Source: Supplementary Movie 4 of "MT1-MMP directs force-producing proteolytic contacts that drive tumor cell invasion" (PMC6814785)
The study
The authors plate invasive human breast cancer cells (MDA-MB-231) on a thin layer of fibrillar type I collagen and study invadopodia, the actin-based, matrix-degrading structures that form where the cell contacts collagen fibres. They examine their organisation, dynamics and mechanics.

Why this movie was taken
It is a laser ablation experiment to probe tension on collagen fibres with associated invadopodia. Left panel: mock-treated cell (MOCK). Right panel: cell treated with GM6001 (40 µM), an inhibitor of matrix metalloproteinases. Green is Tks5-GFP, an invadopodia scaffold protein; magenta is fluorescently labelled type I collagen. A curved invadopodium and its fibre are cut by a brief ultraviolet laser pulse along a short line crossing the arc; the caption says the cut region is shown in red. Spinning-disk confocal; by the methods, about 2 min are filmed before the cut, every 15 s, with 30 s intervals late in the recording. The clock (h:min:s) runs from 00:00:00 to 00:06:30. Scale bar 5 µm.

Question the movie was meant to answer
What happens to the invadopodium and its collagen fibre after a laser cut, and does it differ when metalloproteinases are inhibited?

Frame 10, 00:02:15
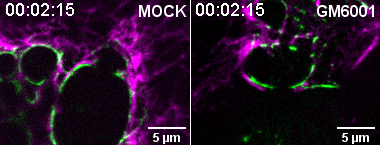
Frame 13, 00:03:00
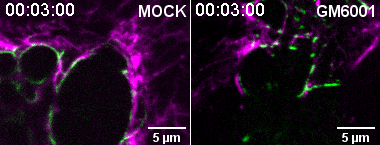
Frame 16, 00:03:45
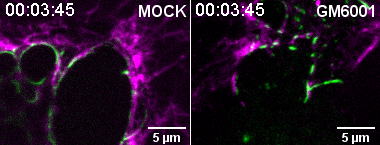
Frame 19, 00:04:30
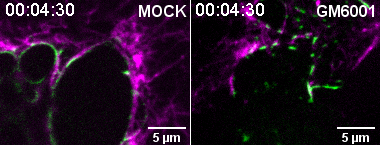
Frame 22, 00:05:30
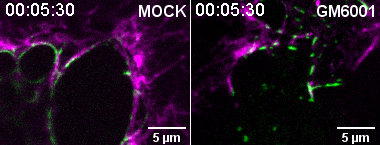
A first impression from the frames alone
Two halves of one cut invadopodium keep their scaffold differently. Frames: after the cut, Tks5 largely leaves the collagen-rich half-arc by frame 13. Weak signal stays at the arc's old position, and a faint patch rides on the fibre tip. The opposite half, joined to the straight extension, keeps bright Tks5 while it straightens and brightens late. Both halves lost curvature, so loss of curvature alone cannot explain disassembly. Inference: scaffold retention may depend on residual load, on fibre type or anchorage, or on supply from the connected extension. The fast-moving fibre may also simply have peeled off the ventral membrane. Uneven laser damage is the main alternative.

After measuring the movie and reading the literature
Cut invadopodium: one half loses its scaffold
In one drug-treated cancer cell, after a laser cut a curved invasive contact, the half whose collagen fibre sprang away further lost most of its Tks5 scaffold within about 45 to 60 seconds while the other half kept it; why is not known.

The contrast is real in the one GM6001 cell filmed; its cause is untested, and the one mechanistic test I could run went partly against my reading.

An invadopodium on collagen is a rim of actin and Tks5 on the inner side of a bent fibre. The source paper cuts such arcs to measure recoil. Here the left half loses about five-sixths of its Tks5 per µm within 45-60 s while collagen on the same piece stays nearly constant. The right half, joined to a straight branch, dips and recovers. Nearby Tks5 structures stay steady. Two parts of the first description need correcting: the left piece does not clearly straighten, and the right half's late brightening is partial recovery below its pre-cut total, with saturated pixels.

In the first frame after the cut, the left rim is still a bright arc but lies 0.4 µm inside its fibre and 1.3 µm behind its tip; the right lags by 0.55 µm. So separation comes before most of the loss. I first took slip as the cause. Binning the fibre from its tip weakens that: the right tip slips as far, stays out of register and keeps 83% of its Tks5 over the next 45 s, while left bins with equal or smaller slip keep 10-26%. A version in which failure to re-engage along most of the half matters remains possible, at about 35%.

Other readings stay open. The left fibre ends at the cell's border. It may have lost more load. The junction may supply scaffold to the right. Cytoplasmic green halved at the pulse, so the laser's effect was not purely local, although the lost arc was bright afterwards and a patch near the cut survived.

Repeats are thin. Of three proteolytic ruptures in Movie 2, one loses Tks5, one keeps it and one is unclear. The mock cut is confounded by falls in uncut regions and in collagen.

The paper marks disassembly after rupture in Fig. 2c, and Supplementary Fig. 6b shows what appears to be this cell with the contrast visible but unremarked. Its ablation plots, including Fig. 7i and Supplementary Fig. 7f, show only displacement or velocity. What is left as new is a measured, single-cell extension of a reported effect. The useful next step is Tks5 per half against recoil, re-registration and anchorage across the 43 ablated invadopodia counted in Fig. 6e, with laser-beside-arc controls.

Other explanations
1. Load sensing (loss of resisting tension disassembles the rim), about 20%. For: the freer half is lost. Against: the right half is also cut, straightens and reverses, yet keeps Tks5; the left piece stays curved. Residual load was not measured.

2. Fibre moved to the cell border or off the ventral membrane, about 20%. For: it ends at x 228-238, the left border of the cytoplasmic haze; it explains loss along the whole left piece whatever the slip. Against: most Tks5 is gone by frame 12 with the tip at x about 247.

3. Branch junction supplies or shares scaffold (supply or fibre type), about 12%. For: Tks5 near the junction persists and gathers while the neighbouring stretch of extension dims (columns 314-324). Not separable from anchorage.

4. Uneven laser damage or bleaching, about 10%. For: cytoplasmic green halves at the pulse. Against: the left arc is bright after the pulse and lost over 45 s; the surviving patch is near the cut; other Tks5 structures are steady. No beside-the-arc laser control.

5. Focus or display, about 3%. Collagen per µm is stable on the left.

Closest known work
Nearest: PMC6814785 (source; opened in passages). Same experiment, apparently the same cell in Supplementary Fig. 6b, and invadopodia disassembly after rupture already marked in Fig. 2c. Left as new: the numbers for one cell, that the two halves differ, and that scaffold and fibre separate before most of the loss.

PMC10709148 (opened in passages): invadosomes on bent, caveolae on straight collagen segments in MDA-MB-231; links geometry and mechanics to invadosome presence. No cutting in the passages read.

PMC7480108 (opened in passages): TKS5-FGD1-CDC42 in the same contacts, restates the curvature-friction force model; no rupture test found.

PMC6858452 (search abstract only): podosome mechanosensing and actin architecture; no fibre cut seen.

PMC10567576 (search abstract only): curved integrin adhesions on soft fibres; a different adhesion type.

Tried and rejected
Slip distance alone as predictor of loss: not supported. Focus loss of the left half: rejected. General bleaching as sole cause: rejected, other structures steady, though cytoplasmic green did fall. Mock panel as replicate: rejected. Both halves losing curvature: not supported for the left. Right-half brightening above starting level: not supported by box total. Ordinary GM6001 turnover: no comparable losses in Movie 3. Seven literature searches found no paper comparing scaffold on two halves of a cut invadopodium; searches cover titles and abstracts only.

